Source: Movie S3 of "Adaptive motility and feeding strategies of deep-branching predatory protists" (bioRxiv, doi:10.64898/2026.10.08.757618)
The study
The authors film and track small bacteria-eating flagellates in batch cultures with their bacterial prey, to describe how single cells behave. This species, Jakoba libera, is a marine protist (strain ATCC 50422) grown in artificial sea water with dilute LB, at about 20 °C in the dark. A typical excavate has two flagella, anterior and posterior, and a ventral feeding groove in which the posterior flagellum lies.

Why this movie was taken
It is part of the basic description of the behaviours of this species, here a cell in the bulk liquid. It is a high-speed movie of an unlabelled, untreated cell, apparently in bright-field; grey levels are not a molecular marker. The file opens with a title card carrying a green cartoon of the cell, which is not data. Single panel. Clock in ms at top right, reading 4928 ms at the end; scale bar 10 µm. The exact frame rate, playback speed and objective for this movie are not stated.

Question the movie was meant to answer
How does a J. libera cell move in the bulk fluid, and what do its body and flagella do meanwhile?

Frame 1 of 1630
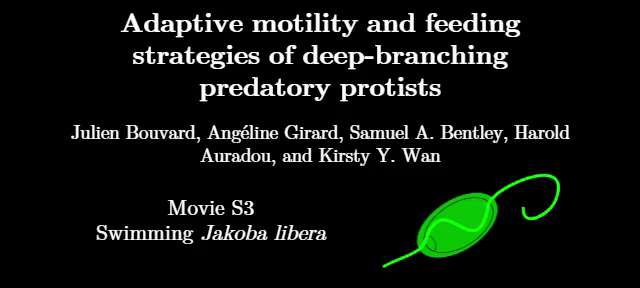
Jakoba libera is a small, single-celled marine predator of bacteria, and its swimming and feeding machinery share the same two flagella. In typical excavates, both flagella arise near the front of the groove; dynein motors slide their axonemal microtubules to produce bending waves. The anterior flagellum extends into the water, while the posterior one beats within the ventral groove, which is stiffened by microtubule roots. In jakobids generally, that posterior flagellum carries a vane and draws a current through the groove, bringing bacteria to be engulfed toward its rear. At this scale viscosity dominates, so a cell stops almost as soon as its flagella stop pushing, and any asymmetry in the beat can turn or roll the body.

The movie is about to probe how one untreated cell in open fluid uses this machinery: which flagellum probably drives it, whether the body rotates, and how straight its path is.

No living cell is visible yet, so its state is unknown. The title card announces a swimming cell, and its cartoon gives only the expected plan: a hooked anterior flagellum, and a posterior flagellum that waves along the groove and trails out behind. Whether the real cell holds its flagella this way remains to be seen.

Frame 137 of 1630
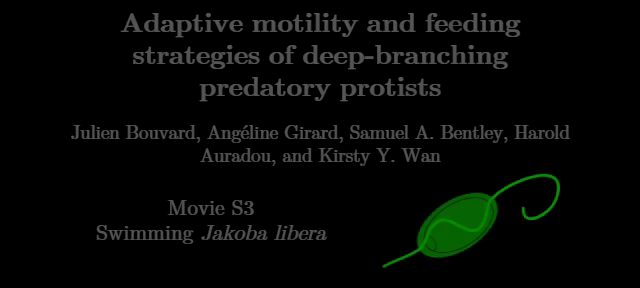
No living Jakoba libera cell has appeared yet, so this interval says nothing about how it swims: only the title card fades, and the drawn flagella keep one fixed shape throughout. The dimming is a video transition, not a change in a cell, and neither beat nor speed can be read from it.

When the real cell arrives, the telling evidence will be which end leads and whether bends travel from the base to the tip of each flagellum. A smooth flagellum passing waves from base to tip pushes its cell away from the tip, so an anterior flagellum that pulls the cell forward would need another beat, such as an oar-like stroke, or hairs that reverse its thrust. Periodic changes in the outline of the body would suggest rolling.

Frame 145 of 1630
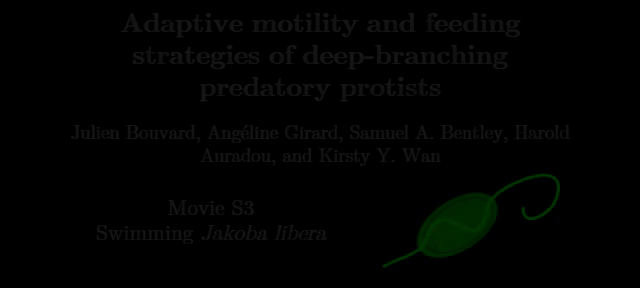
The Jakoba libera cell is still not in view, so these few frames add nothing about its swimming: the title drawing fades almost to black while its flagella hold exactly the same shape. The questions of which end leads, how each flagellum bends and whether the body rolls all stay open.

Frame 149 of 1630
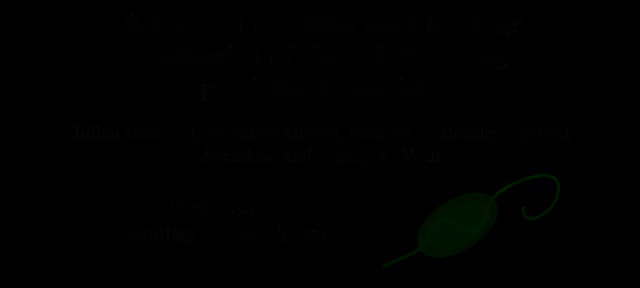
No living Jakoba libera cell is in view yet, so its swimming remains unobserved: the title drawing has faded to near black with both flagella in the same pose, and the dimming is only the transition to the recording. This interval therefore tells us nothing about beat, speed or body rotation, and the earlier questions stand unchanged.

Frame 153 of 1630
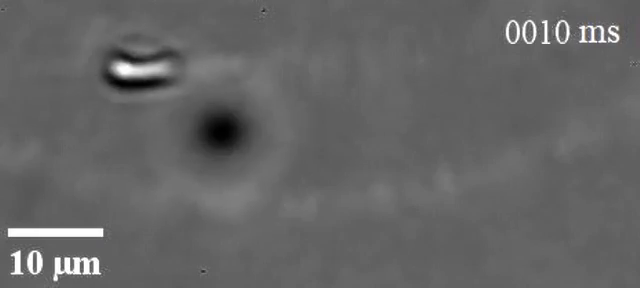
A living cell, probably J. libera, comes into view already moving. The elongated body, about 7–8 µm long, slides roughly 0.4 µm along its long axis in the first 10 ms, while the round, blurred object beside it stays put. This relative movement points to active swimming rather than shared drift. The shift runs away from the end where a very faint filament, probably a flagellum out of focus, extends into the water. A cell without inertia moves only as its flagella push, so these 10 ms probably catch one phase of a beat, and the tens of µm/s they imply need not be net progress.

The body's concave flank could be the ventral groove seen from the side, though refraction could also exaggerate the curve. The filament is too blurred to show its beat, so which end leads cannot yet be said. The round object may be another cell or a particle at a different depth. Neither rolling nor turning is evident yet.

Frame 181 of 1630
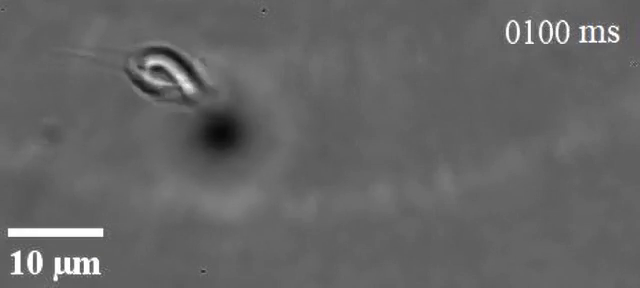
The cell is probably pulling itself forward with its anterior flagellum while its body rolls and pitches. It moves 2–3 µm in 90 ms toward the end where a faint flagellum beats, but unevenly: forward to about 40 ms, back by about half a micrometre at 50–70 ms, then forward again. Because this stretch runs from a slip to a forward peak, the 30 µm/s it implies is too high; averaged over a beat the cell makes nearer 20 µm/s. The flagellum reaches out at an angle by 20 ms, is scarcely visible at 40–50 ms, and bends into a hook at 80 ms. Forward peaks at 50 and 100 ms suggest a beat of 50–60 ms. That would fit an oar-like stroke, whose recovery drags the body back because viscosity leaves nothing to coast on.

The narrow, concave profile opens into a broad oval with an internal loop, so the cell has probably rolled to show its groove and rims, though sharper focus contributes. Its axis also swings by tens of degrees. A thin, straight filament now trails behind, probably the posterior flagellum.

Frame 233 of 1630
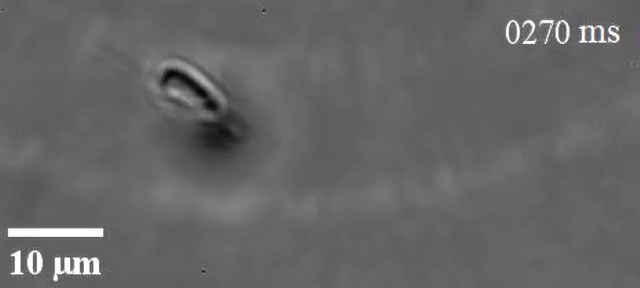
The cell now creeps forward in steps, which supports an oar-like pull by the anterior flagellum. At 130 and 190 ms the body slips back by up to about 0.7 µm, and it moves ahead by 160, 220 and 270 ms. The net gain is about 3 µm in 170 ms (15–18 µm/s), close to the earlier beat-averaged pace. Without inertia, each slip back probably marks a recovery stroke pushing the cell the wrong way, so progress is only the difference between strokes. The steps repeat every 50–60 ms.

The leading flagellum curls at its tip at 160 ms, hooks by 190 ms, then reaches forward at 220–240 ms. The other filament trails almost straight, probably dragged, with no visible wave.

The concave flank, probably the groove, keeps facing the same side. That favours rocking over the full rolling I considered earlier; the reversing contrast suggests a shift in depth.

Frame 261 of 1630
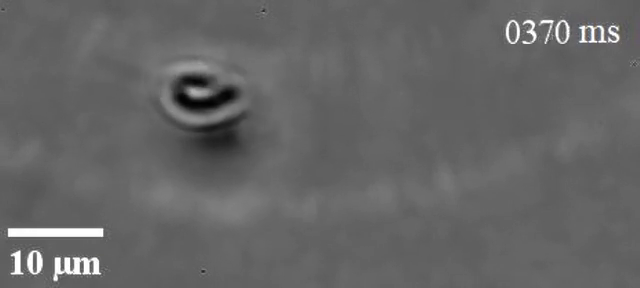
The anterior flagellum is probably still rowing the cell forward, and reach and sweep now line up with the body's steps. At 290 ms the flagellum stretches about 5 µm ahead while the body sits almost 1 µm back; at 300 ms it bends sideways into an arc, and by 320 ms the body has jumped ahead. A faint hook reaches out again at 340–350 ms as the body slips back, then another advance follows by 370–380 ms. Forward peaks near 210, 270, 320 and 370–380 ms give a beat of about 55 ms (18 Hz). Net progress remains near 15–18 µm/s.

The body also broadens, then between 350 and 370 ms swings its axis by tens of degrees and shows its open, probably grooved, side on the opposite flank. This weakens my preference for rocking: a fast partial roll is likely, though pitch or focus could contribute. The posterior filament trails straight and faint, without resolved waves.

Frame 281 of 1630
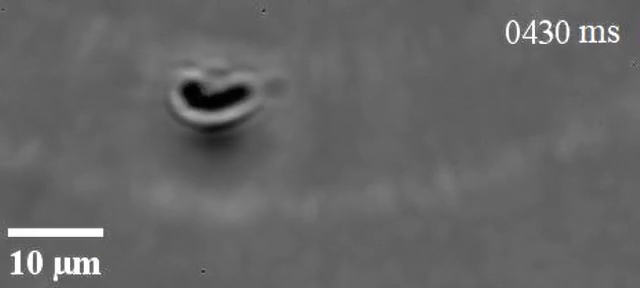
The cell completes another row-and-slip cycle, with a clearer view of how the anterior flagellum pulls. The body slips back about 1.2 µm between 380 and 400 ms while the flagellum reaches out as a faint line ahead. By 410 ms the flagellum shows a small blurred curl or hook, which stays almost fixed in the water until 420 ms as the body closes on it; both are farther forward by 430 ms. This is what an oar-like stroke would give: drag holds the bent flagellum and the body is drawn toward it. The body regains about 2 µm, for a net gain near 1.2 µm (20 µm/s), and the timing still fits 50–60 ms per beat.

The front dips during the slip and lifts during the pull, probably because the stroke pushes off-axis. The open loop becomes a notched, concave profile on the same flank, suggesting a partial roll or pitch, with no full turn shown. The posterior filament trails faintly, its beat still unresolved.

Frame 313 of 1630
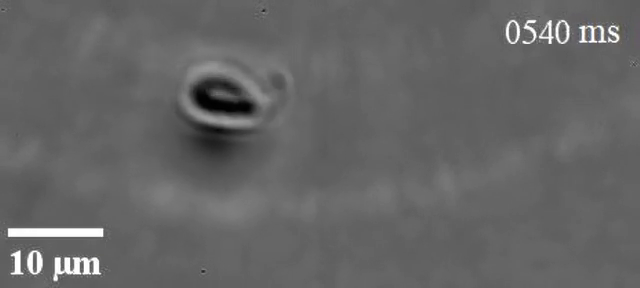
The cell rows through two more beats at a steady pace, gaining about 1.7 µm in 110 ms once the back-and-forth of each beat is averaged out (roughly 15 µm/s). The anterior flagellum unrolls ahead at 450–460 ms as the body slips back, swings out toward the concave flank by 470 ms, and is curled close to the front again by 490 ms, when the body has moved forward. So the body advances while the outstretched flagellum sweeps aside, as a power stroke should make it. The second reach is clearest: at 520 ms the flagellum extends some 7 µm in an arc toward the concave flank, with the body set back, it stands out sideways at 530 ms, and by 540 ms it has curled into a hook beside the advancing front. Forward peaks at 430, 490 and about 550 ms keep the beat near 60 ms.

The body stays narrow through the first pull, then opens into a broad loop at 540 ms. Rolling or pitching is therefore probably not locked to every beat. No posterior filament is resolved here, so its contribution remains open.

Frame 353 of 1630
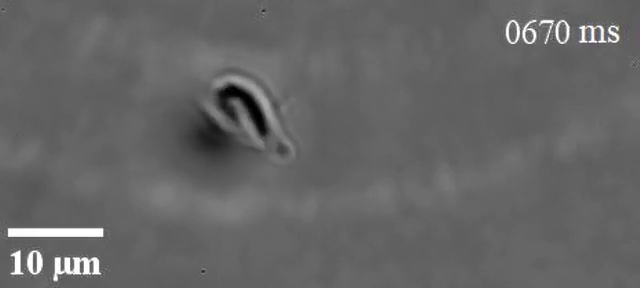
The cell keeps rowing at about 60 ms per beat, but now it turns as it pulls. The anterior flagellum unrolls to 5–6 µm ahead at 580 ms as the body slips back slightly; by 610 ms it has swept aside, the body has advanced about 1.5 µm and its front has swung some 40°. A second reach at 630–650 ms ends in another pull by 670 ms. The axis recovers only partly between pulls, so the cell gains about 2 µm in 130 ms (15 µm/s, averaged over the beats) while its heading shifts by roughly 40°. An off-axis stroke probably causes this turn.

Between 580 and 610 ms the open side moves to the opposite flank, so a partial roll probably accompanies the pull, although pitch could contribute. Bends at 650 ms appear as two dark spots, probably where the flagellum leaves the focal plane, suggesting a three-dimensional beat. Before each reach the flagellum forms a loop that lengthens forward from the front of the cell (550–570 and 620–640 ms), so the reach is an unfolding, with the bend moving outward. At 670 ms a thin line borders the concave flank, either the groove rim or the posterior flagellum.

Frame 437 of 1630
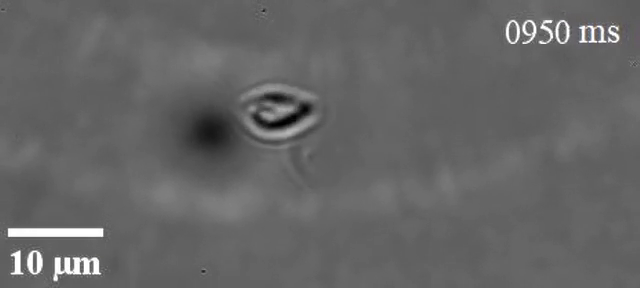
The cell's rowing stroke now steers as well as pulls. At 770 ms the anterior flagellum stretches about 7 µm ahead, and by 810 ms it has drawn back into a blurred hook and the body has gained about 2 µm. Another full beat follows, with a slip at 840 ms and a pull by 880 ms, before the next reach at about 910 ms. By 950 ms the body has moved about 2 µm and its front has swung some 40–50°, while a thin filament, probably the same flagellum, slants away from the opposite side. This is what torque balance predicts: with no inertia, a flagellum swept to one side turns the cell the other way. Net progress is about 4 µm in 280 ms (15 µm/s). Forward peaks at 740, 800, 880 and 960 ms show that the beat has slowed to roughly 70–80 ms.

The slim, concave profile opens into an oval with inner structure by 860 ms and stays open to 950 ms. The cell has probably rolled partly to show its groove, outlasting a beat, though focus may contribute. No trailing posterior filament is clearly resolved.

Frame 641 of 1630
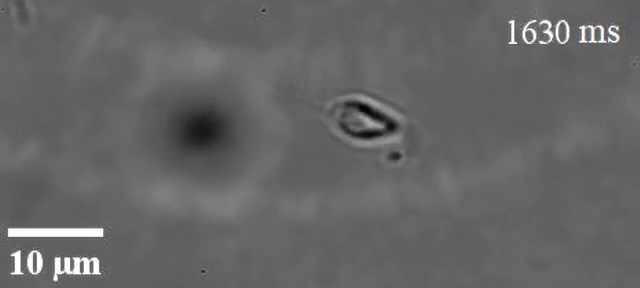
The cell swims on a winding path, pulled by an anterior flagellum whose folding is now clear. It advances about 9.5 µm in 680 ms (14 µm/s), in steps of about 70 ms. Its heading veers about 30° toward one side by 1180 ms, then swings back through some 70° by 1520 ms, probably because off-axis strokes turn the body.

The flagellum's cycle can now be followed. It reaches ahead at 1180–1190 ms, sweeps toward the groove side by 1210 ms, curls beside the front, and then a hairpin lengthens forward until the flagellum is straight ahead again at 1260 ms. The same hairpins open at 1320–1350 and 1380–1410 ms. The body advances during the sweep and slips back while the hairpin opens, so the fold belongs to the recovery stroke and its bend moves from base to tip. As in many cilia, folding probably lowers the drag of recovery, which would explain why the slip is smaller than the pull.

The concave side moves from one flank at 1070 ms, through a broad oval, to the opposite flank by 1520 ms. This strengthens the case for a slow roll of up to a half turn. The posterior filament trails almost straight from 1290 ms, while a ruffled line along the groove side at 1520 ms may be its beating base or the groove rim.

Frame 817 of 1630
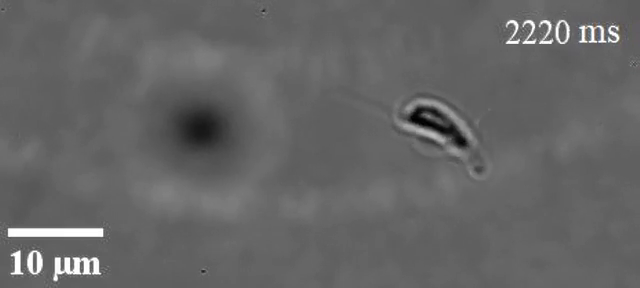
The cell is probably swimming along a loose helix, rolling as its anterior flagellum pulls it. The groove side lies on one flank at 1830–1930 ms, turns through a broad oval at 2020–2120 ms, and reaches the opposite flank by 2220 ms. With the earlier switch (1070 to 1520 ms), half turns of 350–400 ms suggest roughly one roll per 0.7–0.8 s, about ten beats per turn. The two broad views also differ: the flagellum is blurred in the one at 1630–1720 ms but sharp at 2020–2120 ms, as it was at 1320–1410 ms. A cell rocking through a single face should show its flagellum at the same depth each time, so a full roll is the better reading. Heading swings by some 40° and then 60°, each time toward the groove side. A pull biased toward the groove would do this, and rolling would average the bias into forward progress, although the curved body exaggerates the swing.

Progress is about 7 µm in 590 ms (12 µm/s). The anterior flagellum extends almost straight for 6–7 µm at 1930 ms and hooks back at 2120 ms.

A thin arc bridges the concave flank at 1930 and 2220 ms, so it follows the groove: probably its rim or the beating posterior flagellum or vane. The distal posterior filament trails 7–8 µm, nearly straight.

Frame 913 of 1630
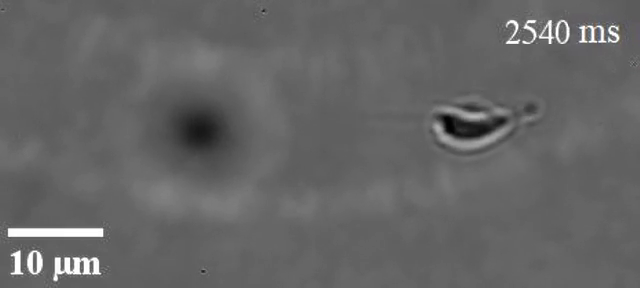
The cell swings its groove back to the other flank while its anterior flagellum keeps pulling, which supports a loosely helical path. The concave side lies on one flank at 2220–2270 ms, gives way to a broad oval at 2330–2430 ms and reappears opposite by 2490 ms. The broad views now recur about 300–350 ms apart, so a full roll takes about 0.7 s. In this broad view the flagellum is blurred, as at 1630–1720 ms and unlike the sharp view at 2020–2120 ms. Alternating depths of this kind fit a cell that turns fully over better than one that rocks, though the transparent body does not itself show whether groove or back faces us.

The anterior flagellum folds into a hairpin at 2270 ms and arcs toward the groove side at 2330 ms; at 2540 ms its tip again leans groove-ward, now in the opposite direction. Its beat plane probably turns with the body. The front swings some 40–50° toward the new groove side, and the cell gains about 4 µm (12–13 µm/s).

The arc bridging the groove also changes flank, while the posterior filament trails nearly straight, apparently realigning with the body.

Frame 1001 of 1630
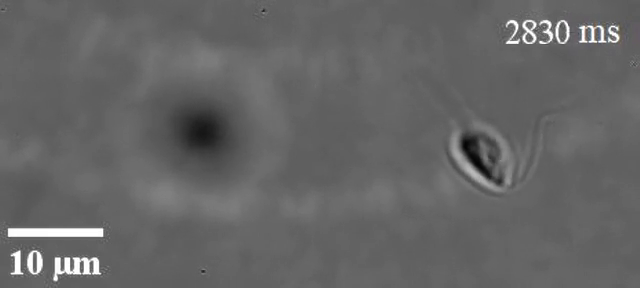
The cell turns sharply as its anterior flagellum changes to a slower, longer-held stroke on the groove side. The flagellum reaches ahead at 2640–2650 ms and does not reach again until 2780 ms, about 130 ms later, roughly twice the beat period of 65–70 ms seen before. In between it stands out on the groove side at 2670–2740 ms while the front swings some 40–50° the other way. It straightens ahead at 2780 ms as the body slips back about 0.6 µm and the turn partly reverses; by 2830 ms it is swept aside again and the heading is about 60° from its start. Torque balance explains this turn, which runs away from the groove, unlike my earlier rule. Slowing the beat and holding the flagellum to one side is probably how this cell steers, though what triggers it is not visible.

The flagellum is kinked during recovery: from 2710 to 2780 ms a sharp bend leaves the base and moves outward while the outer part still points back along the groove side. This is a bend travelling base to tip.

The body broadens at 2640–2690 ms, but the groove returns to the same flank, so the roll has probably slowed or paused along with the beat. Net progress is about 11 µm/s, and the nearly straight posterior filament realigns behind the turning body.

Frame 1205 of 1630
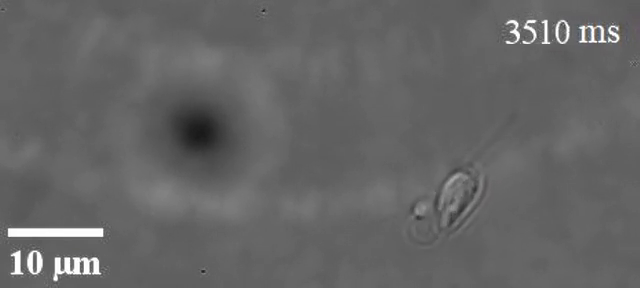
The cell keeps turning on a slowed beat, then returns to its usual rhythm and swims off in a new direction. The anterior flagellum reaches ahead at 2910 ms and about 3020 ms, 110–130 ms apart, and between reaches it is held out on the groove side; each time a bend forms at its base and moves outward (2870–2910 and 2970–3010 ms). Strokes stay irregular and mostly slow to about 3240 ms, with the folded flagellum almost unchanged ahead of the front at 3160–3220 ms. From there they come every 60–70 ms again.

The cell probably rolls about half a turn meanwhile, and its flagellum goes round with it. The groove keeps to one flank until about 3030 ms; at 3170 ms the body is a nearly symmetric oval with the blurred flagellum ahead; by 3400 ms the concave flank and the flagellum's later loops lie on the opposite side. This supports a beat plane fixed to the body.

The heading turns some 80–90° by 3400 ms, first away from the flagellum, then toward it, so torque from the visible sweep alone does not explain the whole turn.

The body gains only about 1.5 µm by 3170 ms (under 5 µm/s), then about 4–5 µm by 3510 ms (12–14 µm/s). Fewer strokes would give less pull, although foreshortening suggests it also pitched, so part of the stall may be only apparent. The bright spot on the flagellum is probably a curl seen end-on; nothing shows a captured bacterium. The posterior filament trails straight, realigning.

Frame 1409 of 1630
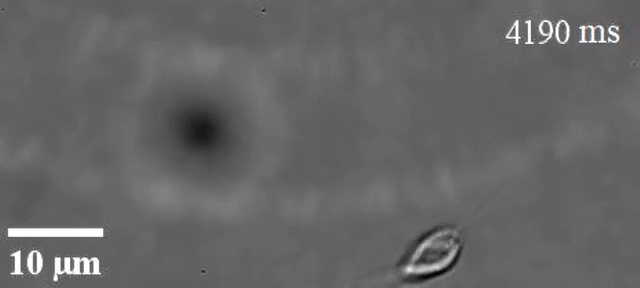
The cell turns, probably rolls, and then slows strongly in our plane. It gains 6–7 µm by 3970 ms (about 14 µm/s), then only about 1 µm to 4190 ms (4–5 µm/s). The flagellum is still working: the body keeps stepping back and forth by about a micrometre every 70 ms or so, so this is not a rest. The body's contrast also sharpens strongly from 3830 ms, so the cell has probably changed depth, and part of the slowing may be motion toward or away from us.

The anterior flagellum unfolds forward as a hairpin at 3530–3560 and 3590–3620 ms, about 60 ms apart. At 3630 ms it runs straight ahead for about 3 µm, then kinks almost at a right angle, leaving a straight outer segment. Bending is therefore concentrated in a short stretch, as expected if dynein activity is locally unbalanced. By 3740 ms it points straight ahead, in another reach.

The heading turns about 35° by 3740 ms and swings back some 50° between 3850 and 3970 ms, while the thick bright rim changes flank. A partial roll probably accompanies this, though depth-dependent contrast could mimic it.

The posterior filament follows each turn, nearly straight. Faint paired lines at 3740–3850 ms may be one defocused filament or slight lateral motion, so they do not establish a propulsive beat.

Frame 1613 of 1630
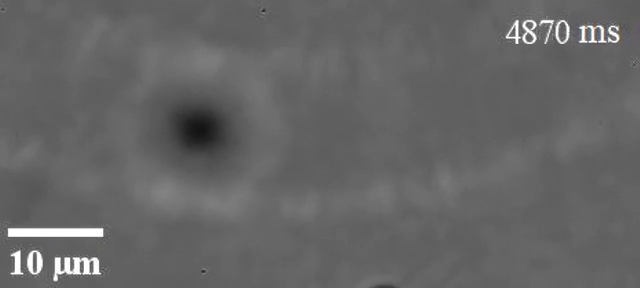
The cell advances again after the slow stretch, moving about 8–10 µm by 4870 ms (roughly 12–15 µm/s, its earlier pace). That makes a lasting loss of propulsion unlikely, since a cell without inertia needs continued flagellar work to move. The anterior flagellum is still rowing: it reaches ahead at about 4200 and 4260 ms, and its curled tip lies beside the front at 4290–4300 and again at 4350 ms, about 60 ms later. After that the front has left the field and the strokes cannot be followed.

The posterior filament trails 7–8 µm in an almost straight line. It rocks with the body at each step, and also swings about 30° as the body turns between 4310 and 4530 ms, then returns by some 20–25° at 4760 ms. Drag would align a passive filament with each new heading in this way. It shows no propulsive wave in this sharply focused stretch, though small or fast beats, and any beating inside the groove, could be missed.

The open loop gives way to a narrower, filled profile by 4530 ms, which fits another partial roll or pitch, but focus and cropping prevent counting a turn. The rear edge shows at the border at about 4810 ms, withdraws, and shows again at 4870 ms, which suggests the body still slips back with each beat.

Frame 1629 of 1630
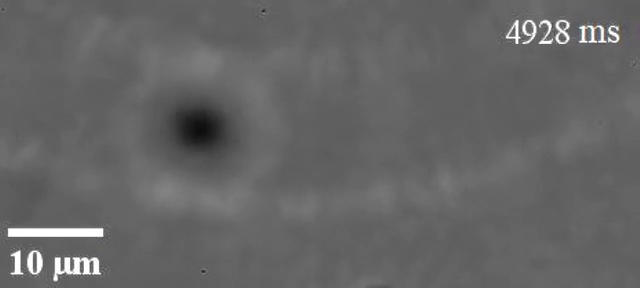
The cell is probably still rowing as it leaves the field, because its edge comes and goes at about the beat period. The dark edge of the body shows at 4870 ms, shrinks to a faint bright rim by 4880 ms, is absent from 4890 to 4910 ms, and returns at 4920–4928 ms, less far in. That interval of about 58 ms repeats the one before it (about 4815 to 4870 ms), so it favours beat-by-beat slips back over a sideways turn. The anterior flagellum is out of view, and only a faint trace of the posterior filament remains.

The round, blurred neighbour has drifted only about 2 µm in all, mostly in the first 1.4 s and against the cell's early direction of travel. Shared drift therefore does not explain the cell's travel; the neighbour is an inert particle or a resting cell at another depth.

Overall, this movie supports a cell pulled at about 12–15 µm/s by an oar-like anterior flagellum beating near 15 Hz, winding and probably rolling, with its posterior filament trailing. Whether the posterior flagellum also beats inside the groove remains unresolved.

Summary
*Jakoba libera* rows itself forward with its anterior flagellum, whose dynein-driven bends probably pull against viscous water. The flagellum reaches ahead, sweeps toward the groove side while the body advances, curls, and unfolds forward again as a hairpin while the body slips back by up to about 1.2 µm. The beat lasts 50–60 ms up to about 700 ms, then 65–80 ms (about 15 Hz) to 2650 ms. Net speed stays near 12–17 µm/s through this time.

The heading winds, often by 40–60°. The concave, probably grooved, flank changes sides every 300–400 ms or so, giving about one roll per 0.7 s. Between 2650 and about 3240 ms the strokes become irregular and mostly slow, many about 110–130 ms apart, with the flagellum held to the groove side. The cell nearly stops advancing and turns by more than 90° before its usual rhythm returns. A second slow stretch (3970–4190 ms, 4–5 µm/s) comes with a probable change of depth, while the beat continues. The posterior filament trails nearly straight until the cell leaves, about 4.9 s.

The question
The movie answers most of the question. It clearly shows a cell advancing in back-and-forth steps along a winding path, anterior flagellum first (380–430, 520–540 and 580–670 ms; frames 281, 313 and 353). The flagellum's cycle of sweep and hairpin recovery can be followed (1180–1260 and 1320–1410 ms, before frame 641), and bends move from base to tip (2710–2780 and 2870–2910 ms; around frames 1001 and 1205). An oar-like pull is therefore well supported, though the forces are inferred.

Body rolling is likely from the groove's changes of flank (frames 817, 913 and 1205). The flagellum is sharp in one broad view of the body (about 1350 and 2100 ms) and blurred in the other (about 1670 and 2380 ms), which a full roll explains better than rocking. The winding path is probably a loose helix, but only its projection is seen. The posterior flagellum's outer part trails without a visible wave; its activity inside the groove remains unresolved. One cell cannot represent the species.

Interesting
1. The cell turns sharply when its anterior flagellum slows to about half its usual rate and is held to one side (2650–3030 ms). A one-oared swimmer may steer by changing stroke timing. I am confident of the slower beat and its coincidence with the turn, less so that it causes the turn. Tracking many turns, with the flagellum followed in every frame, would test it.

2. The body slips back while the folded flagellum opens forward, so recovery cancels part of each power stroke, perhaps a cost of a flagellum that also serves feeding. I am confident of the slips and their timing, less so of that cost. A resistive-force model fed with the measured shapes would test it.

3. The posterior filament realigns with each turn like a passive tail (1290–3510 and 4310–4760 ms). Swimming cells may quiet this flagellum and activate it for feeding. Confidence is low, because small or hidden beats could be missed. Faster, higher-magnification imaging of swimming and attached, feeding cells, with tracer beads, would test this.

